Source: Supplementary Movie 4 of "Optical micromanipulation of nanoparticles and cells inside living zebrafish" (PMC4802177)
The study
The authors inject small particles or bacteria into the circulation of living, transparent zebrafish larvae and test what a focused infrared laser (optical tweezers, 1,064 nm) can do to these objects and to the fish's own cells inside the animal.

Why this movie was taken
It is part of the first tests with injected latex (polystyrene) particles. Larvae were injected at about 2 days old, anaesthetised with tricaine and mounted between cover glasses. The trapping laser is scanned rapidly over several positions, so that several traps can be active at once and each can be repositioned by the operator. The view is the tail region, including blood vessels, in greyscale transmitted light through a 60x water objective; no fluorescent marker is shown. Small round particles can be seen; most experiments used 840 nm or 1 µm particles, but the size here is not stated, nor is the fish line. Single panel, played at 4x real time; no clock or scale bar in the frames. The authors attribute vibration of the image to the heartbeat.

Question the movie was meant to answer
What happens to injected particles in the tail circulation when several optical traps are applied and moved?

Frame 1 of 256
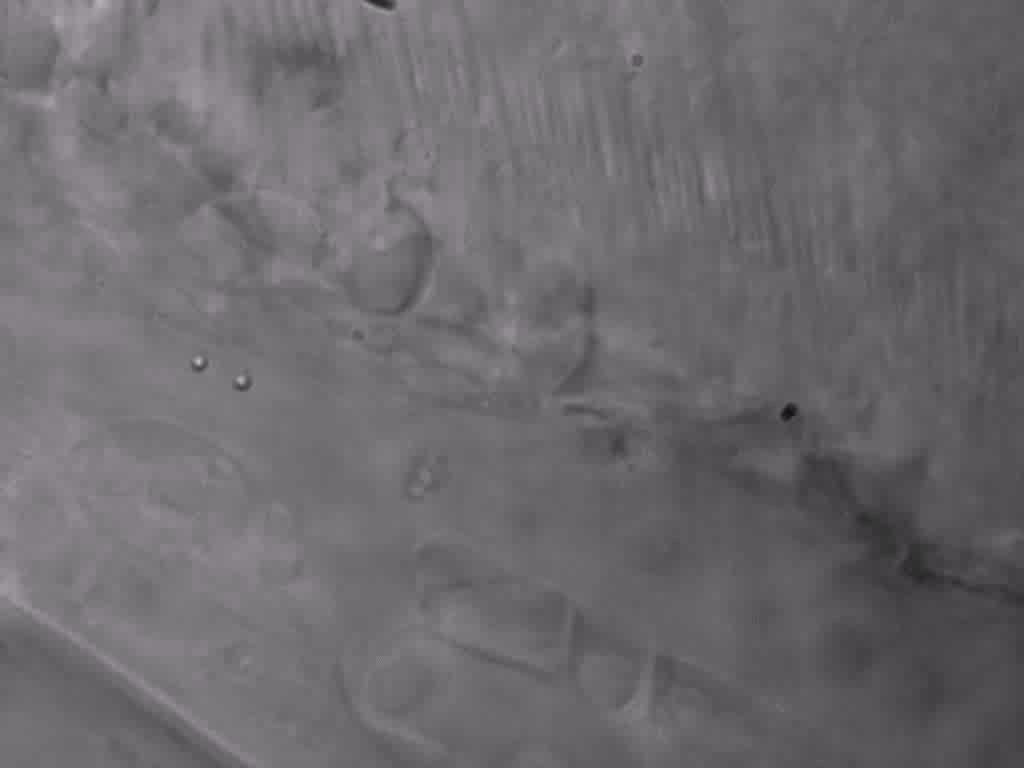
This is the tail of a living zebrafish larva, where blood leaves the heart through the caudal artery and returns through the caudal vein and its plexus. Segmental muscle, recognisable by its fine striations, borders a softer zone of rounded cells and thin membranes. Those cells may be blood-forming or stromal cells of the caudal haematopoietic tissue, but without a marker their identity is a guess. The dark branching material along the muscle margin is probably a melanophore. Beyond lie large, thin-walled compartments and a sharp tissue boundary.

Normally the heartbeat drives plasma and red cells through these vessels, and drag carries any free particle along. In larvae, endothelial cells and macrophages also bind or engulf circulating particles. The experiment asks whether light can overcome these forces: a latex bead refracts more strongly than plasma, so a focused beam pulls it toward the focus, and moving the focus should drag it.

Two beads now sit separately, sharply in focus, in a smooth strip that is probably vessel lumen. No stream of red cells is evident, so flow here may be slow, though one frame cannot show it. Nor can it tell whether the beads are trapped, drifting or stuck to the wall; their movement relative to the tissue will.

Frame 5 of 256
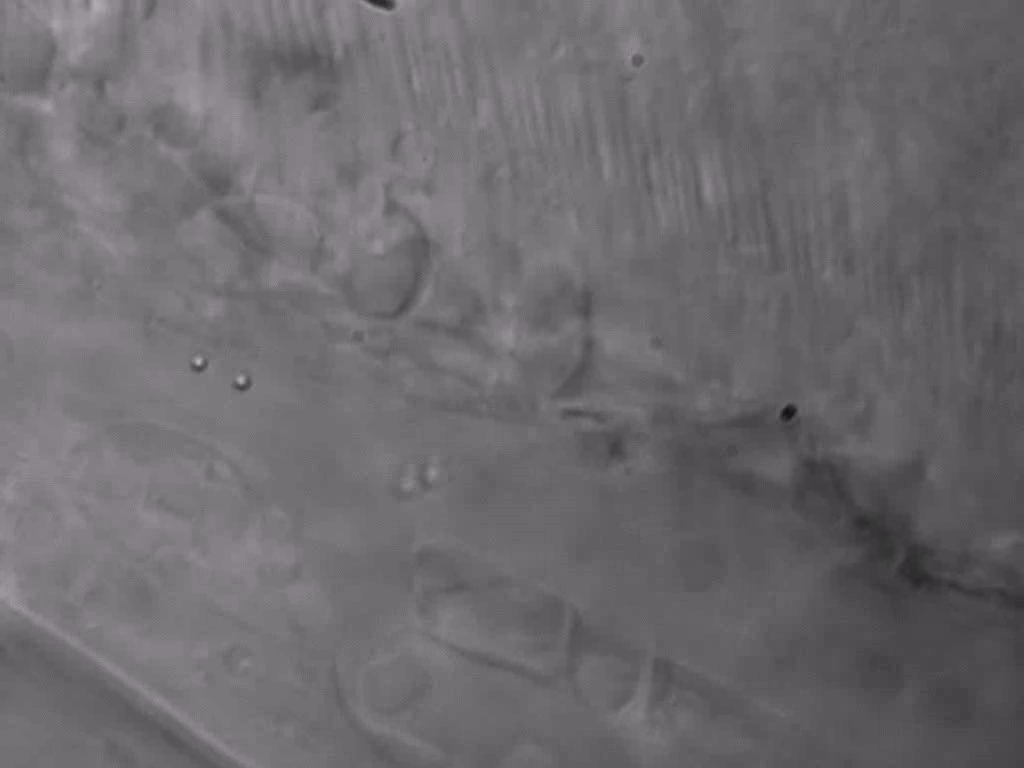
The two sharp beads are already behaving as if optically held. The membranes, muscle-side cells and outer body boundary shift together by about a fifth of a bead's width, yet both beads keep their places to within a few hundredths of a width. Beads stuck to the endothelium should ride with the wall, whereas an optical trap is fixed by the microscope and would hold its bead while the tissue moves past. The shift is small, so a loose tether remains possible.

Deeper in the same smooth strip, a small cluster of particles behaves differently: for most of the interval it is a compact, mottled group, then it appears as two brighter spots side by side. These particles are probably loosely held and turning or moving in depth, because a bead's brightness changes strongly as it crosses the focal plane; a trap pulling on one of them is also possible.

A faint rounded shadow farther along the strip also shifts by most of a cell's width, away from the bead pair, and is probably a blood cell out of focus. If so, the vessel is still perfused, which softens my earlier suggestion of slow flow. No bead has yet been transported.

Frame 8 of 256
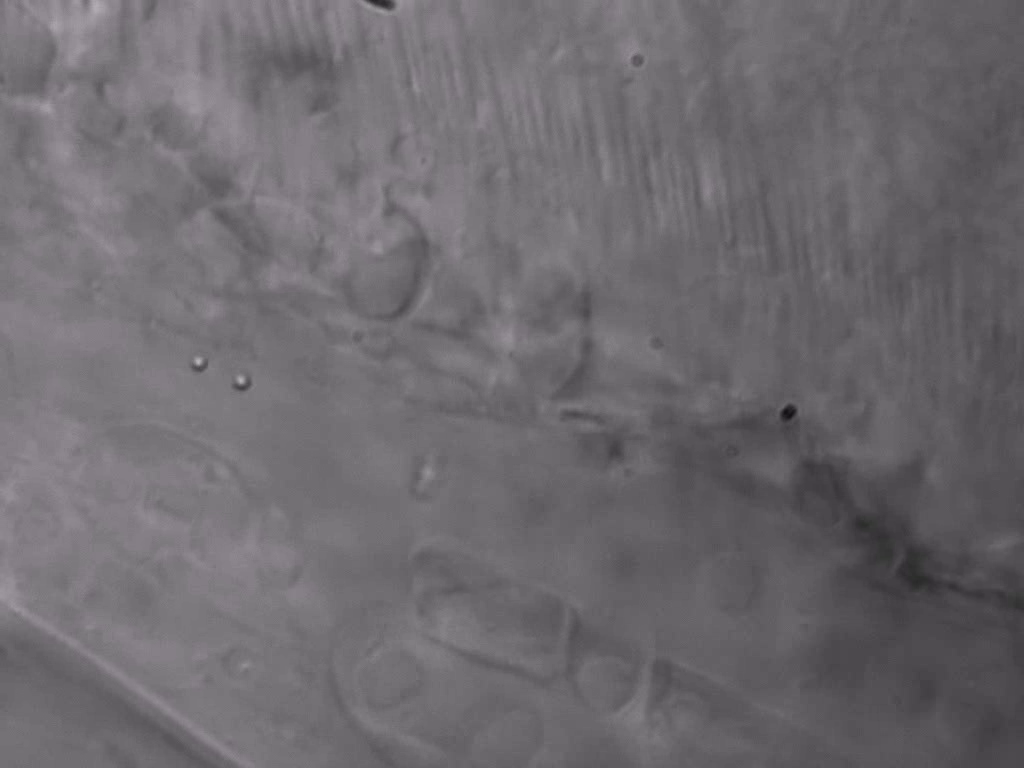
Blood is still moving through this vessel while the two sharp beads stay put. In the smooth strip, a faint rounded outline about the size of a red cell moves roughly half its own width farther from the bead pair, continuing the direction it took before. It is probably an out-of-focus red cell carried by the plasma. The movement comes in a single step, so I can read its direction but not a reliable speed.

The deeper cluster has closed from two spots back into one compact, upright group at nearly the same place, although cells are passing farther along. Particles that are held together and rocking in the flow would do this; a trap tugging at them without yet separating one would look similar.

The sharp pair keeps its spacing despite this flow, and again ignores a slight common shift of the tissue around it. Both fit optical holding better than adhesion to the endothelium. No bead has been transported yet.

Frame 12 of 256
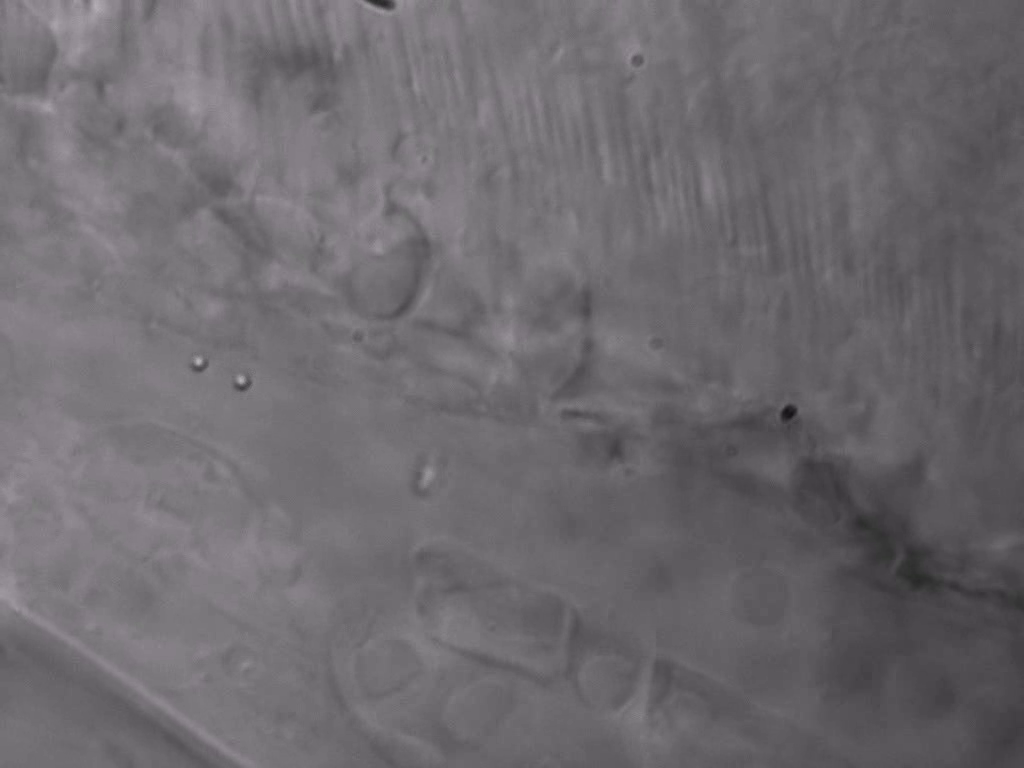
Blood cells are creeping along the vessel while the two sharp beads stay still. A faint rounded outline and a darker shadow deeper in the smooth strip both shift by about half a cell width in the same direction, along the strip and away from the bead pair. Their shared shift supports transport by plasma rather than refocusing. The change again comes in one step, so I read a direction but no reliable speed.

In the neighbouring curved, thin-walled compartment, another rounded cell seems to move roughly the opposite way. It may be a blood cell in a connecting venous channel, though a focus change could contribute.

The cluster stays upright and barely moves, so something holds it too, whether a tether or a trap. The sharp beads' fixed position beside moving cells means they are held against gentle drag. The tissue hardly shifts this time, so this interval adds little to the earlier sign that the hold is optical; a move made by the operator would be stronger proof.

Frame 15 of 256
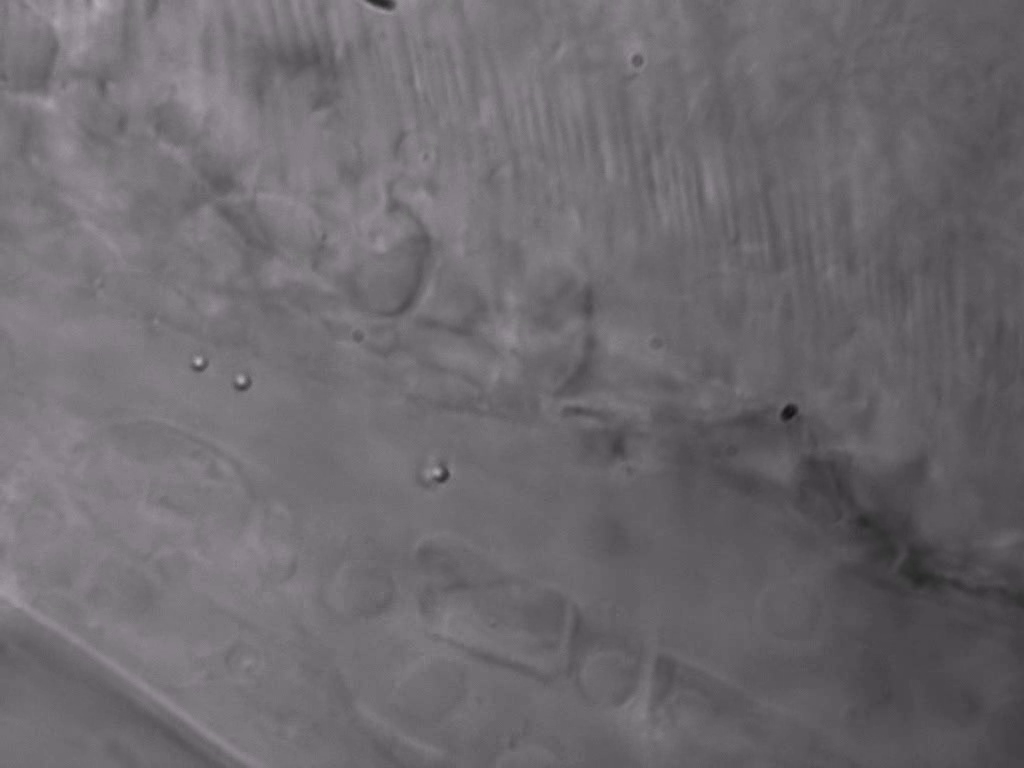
Blood cells are moving in single file through the curved, thin-walled channel. The two rounded cells there each advance by roughly one cell width or a little more, one rounding the bend to its open end beside the smooth strip, while another enters behind. This strengthens my tentative reading of opposite flow in the channel, which is probably a venous plexus branch joining the main vessel. In the strip, the faint cell outline continues away from the bead pair and blurs, while the darker shadow now lies nearer the muscle margin and may be a different cell.

The cluster has changed too. One particle is now sharp, a little under a bead's width along the strip, with a fainter partner still beside it. Either the flow has turned a loosely held pair, or a trap has begun drawing this bead into focus. Its resemblance to the sharp pair makes trapping more plausible than I allowed, though not proven.

The original two beads remain still while the tissue shifts by about a sixth of a bead's width, partly undoing its earlier shift, so they again fail to follow the wall. No long-distance transport has occurred.

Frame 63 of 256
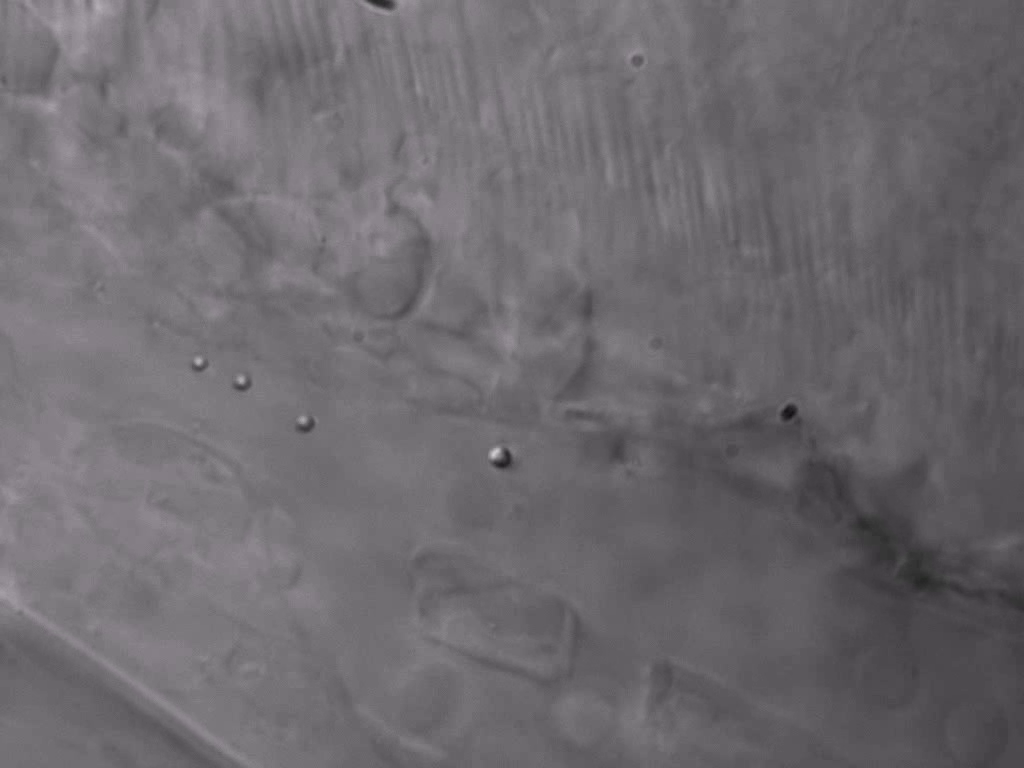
Optical traps are now probably gathering beads out of a loose group and holding them against the flow. The loose particles first go several bead widths back toward the original pair, opposite to the passing blood cells, and blur and re-form on the way. One bead then separates obliquely toward the muscle margin, goes farther along the strip with the flow, and halts in sharp focus. The blurring leaves its identity slightly uncertain. Drag could supply that last leg, but not the stop, because blood cells keep passing beyond the bead while it stays fixed; a trap fits best.

Two defocused particles remain in place behind it. One disappears as a third sharp bead abruptly takes up a place roughly in line with the original pair, so that bead was probably pulled from this reserve. The other is gone by the end.

The bead that halted starts with a small bead's size and contrast, then widens by about a quarter as its contrast more than doubles in one step, and it stays large. Another particle probably joined it in the trap, although a depth change could contribute.

The original pair has not moved, although the tissue around it wobbles and drifts by up to half a bead's width. The pair is therefore unlikely to be fixed to the wall, and the vessel stays perfused.

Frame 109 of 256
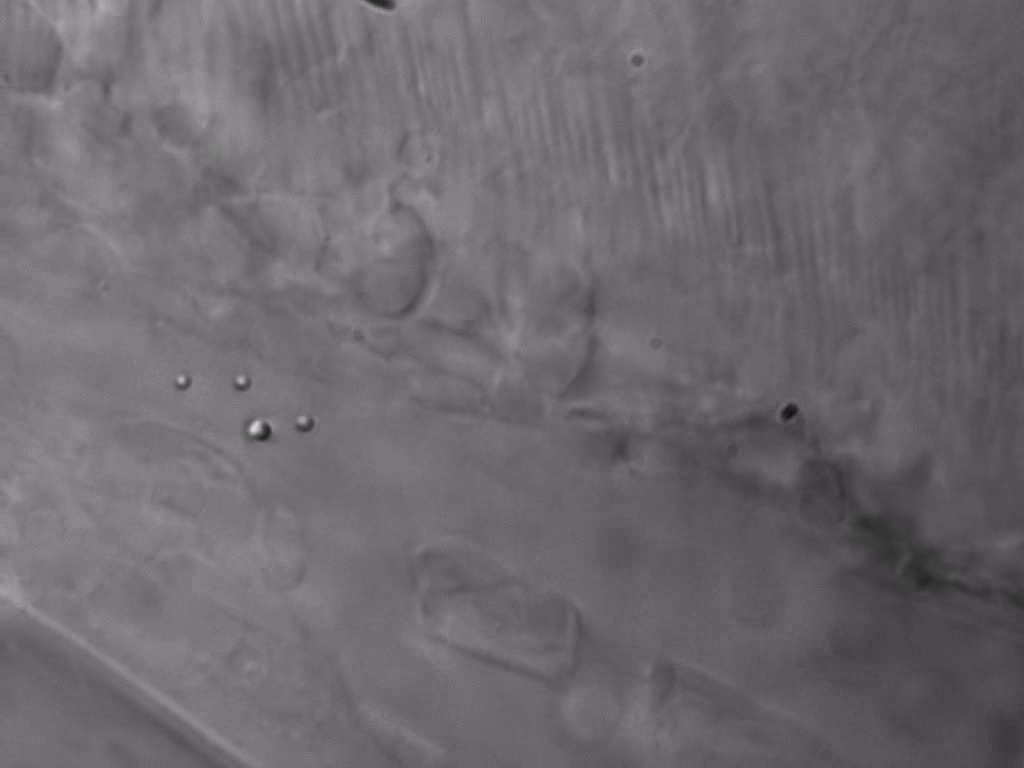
An optical trap now carries the large bead through the vessel against the blood flow. Between about frames 68 and 89 it travels some thirteen small-bead widths along the strip, passes one of the smaller beads and stops beside it. Over much of that time a dark speck among the blood cells drifts a similar distance the opposite way, so plasma drag cannot explain the journey unless flow differs greatly between neighbouring layers.

Late in the trip a faint, defocused particle appears beside the large bead and seems to keep up with it. It then vanishes as the large bead becomes slightly wider, and that width lasts. The trap has probably gathered another particle, which strengthens the idea that the large bead is a cluster, though its members are not resolved.

Late in the interval, the end bead of the row of three steps sideways by about one to two bead widths while its neighbours stay still. Plasma flow should disturb adjacent beads together, so separately steered traps fit best, and this bead cannot be firmly stuck to endothelium. The neighbours have not been moved, but they ignore the tissue's wobble.

Rounded blood cells still come and go, so the vessel remains perfused, and its walls show no obvious lasting distortion.

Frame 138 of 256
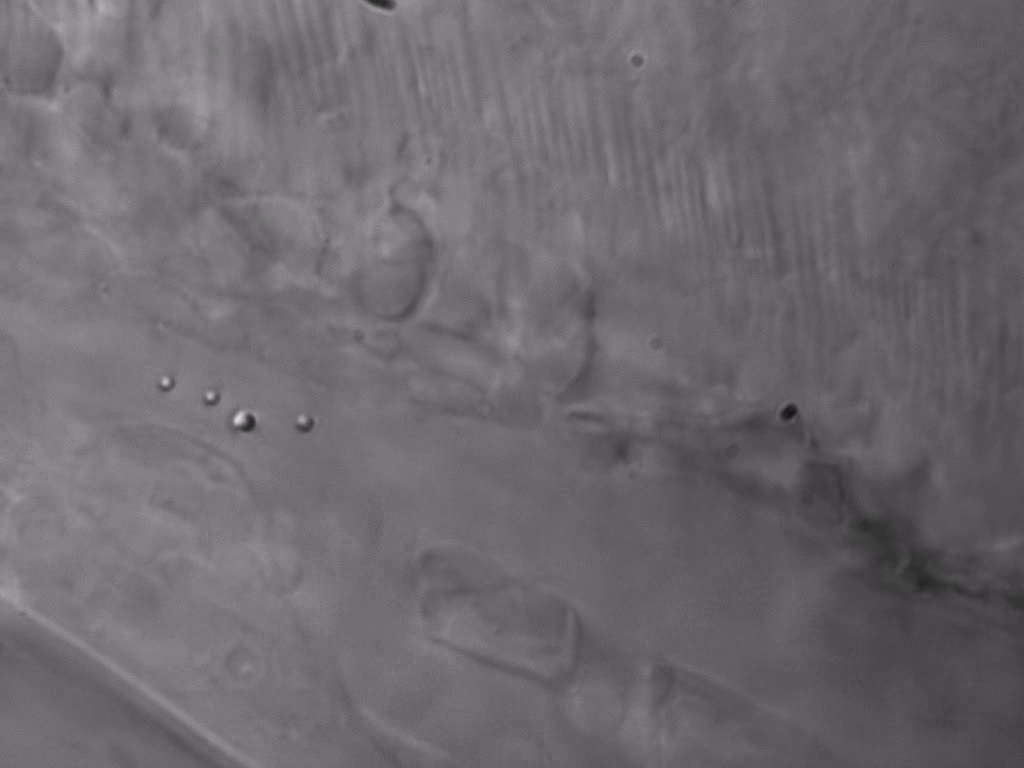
Optical traps are repositioning beads one at a time in a perfused vessel. First the end bead finishes its sideways move with a step of nearly its own width. Then the middle small bead is drawn almost two bead widths, over about frames 117–125, obliquely away from the muscle margin and toward the end bead, while the large bead and the remaining small one stay put. Once those two are still, the large bead is drawn by a little over half its own width up the strip, toward the muscle margin, and joins them in a slanting file. Uniform plasma drag cannot select beads like this, so separately steered traps are now the strongest explanation.

The middle bead's shift argues against firm adhesion to endothelium. The small bead that stayed also fails to follow the wobbling tissue, which shifts by up to a third of a bead's width, so a stationary trap is more likely for it than wall attachment.

Farther along the lumen, a bright speck, probably a free particle, drifts away from the beads and fades, as faint blood-cell shadows come and go. The large bead's move opposes that drift, suggesting the trap overcomes local drag. The large bead keeps its appearance and the walls show no obvious lasting distortion.

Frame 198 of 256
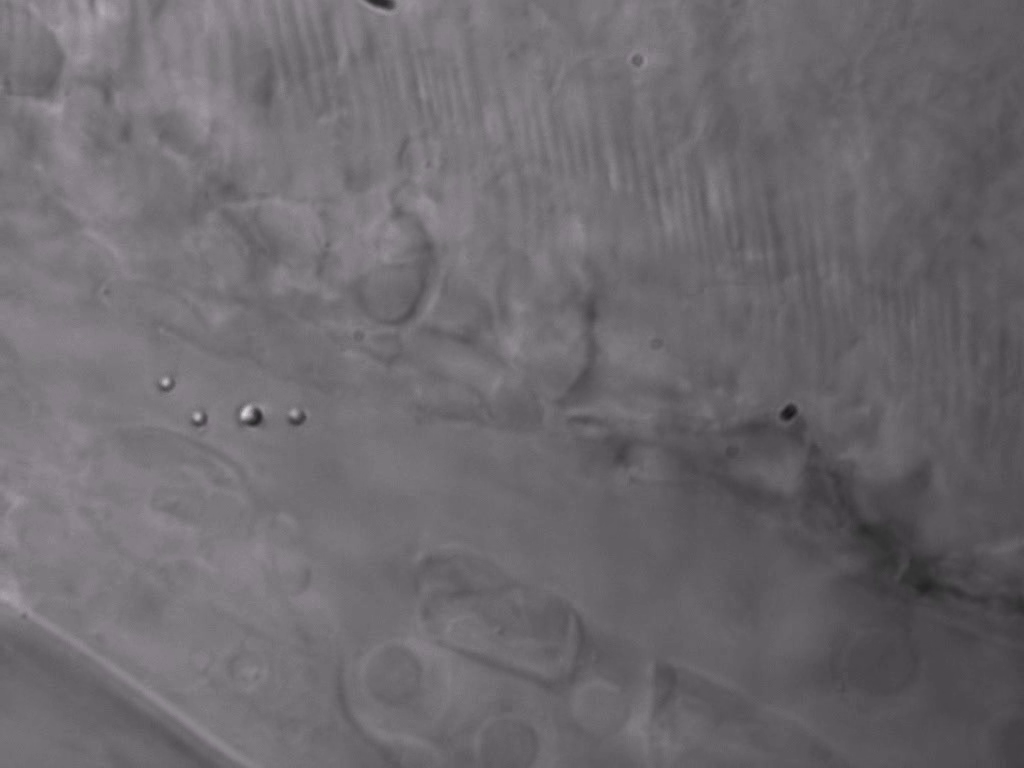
Separately steered traps rearrange three beads while the blood slows almost to a halt. The large bead first completes its small move into the slanting file. The small bead farthest along the strip is then drawn about one width away from the muscle margin, at about frames 150–158. The middle small bead follows with a little over one width in a similar direction, at about frames 171–176. Finally the bead farthest along is drawn back toward the margin by about one width, over frames 185–191, pulls level with the large and middle beads, and stops there in an even row. Neighbouring beads stay still during each move.

Flow falls away over the same period. Blood cells are replaced in the curved channel until about frame 149; afterwards the same cells stay, and the leading one advances only about two thirds of its width by the end. In the strip, cell shadows slow more gradually, and a large out-of-focus one is creeping by the end. The later moves therefore test steering more than strength.

The tissue keeps wobbling by up to a third of a bead's width without carrying the beads. The outermost small bead has not moved this time, but its earlier steered move and its indifference to the wobble make wall attachment unlikely. The vessel walls keep their general shape.

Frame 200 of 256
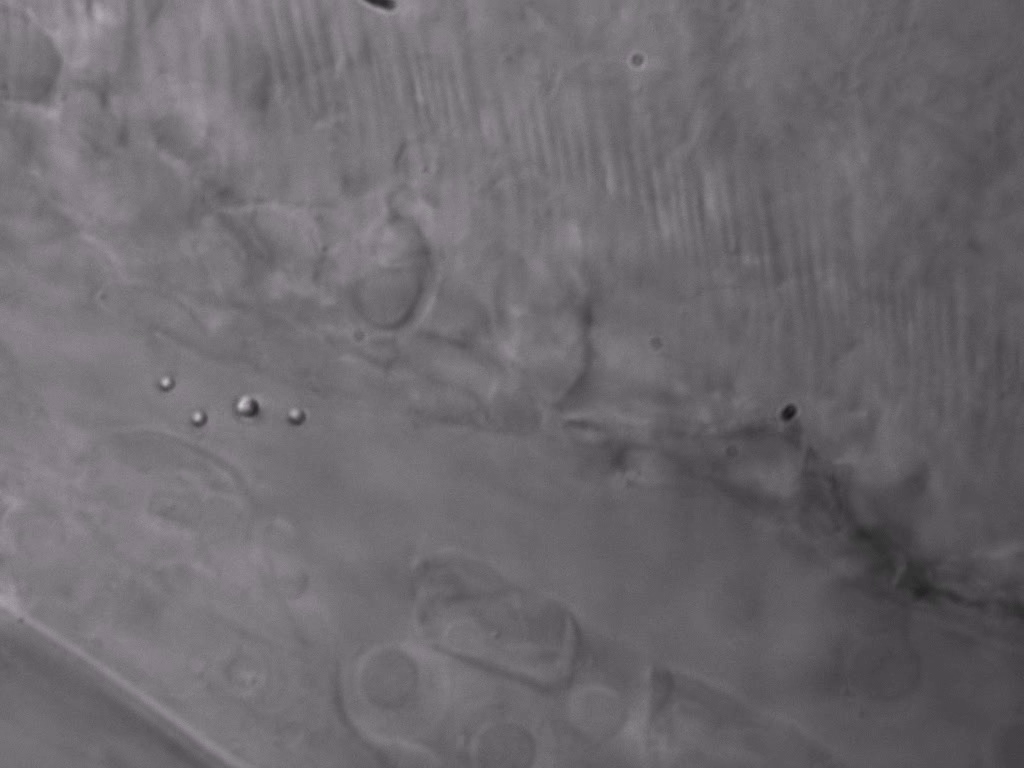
The small beads stay where the optics hold them while the tail moves around them. The tissue shifts as a unit, with the membranes beside the muscle, the rounded cells in the curved channel and the outer body boundary all moving about a quarter of a small bead's width. All three small beads keep their places. A bead fixed to endothelium should ride with the tissue, whereas a trap is set by the optics and holds its bead while the animal moves. This includes the outermost small bead, which was steered earlier but has since stood still. The shift is one more swing of the tissue's recurring wobble, probably driven by the heartbeat; it is small, so a loose tether remains possible.

The large bead moves on its own, stepping about a third of its width across the strip toward the muscle margin and leaving the even row. Its move differs from the tissue's in direction, so a separately steered trap is probably pulling it out of line. I see no lasting distortion of the vessel walls.

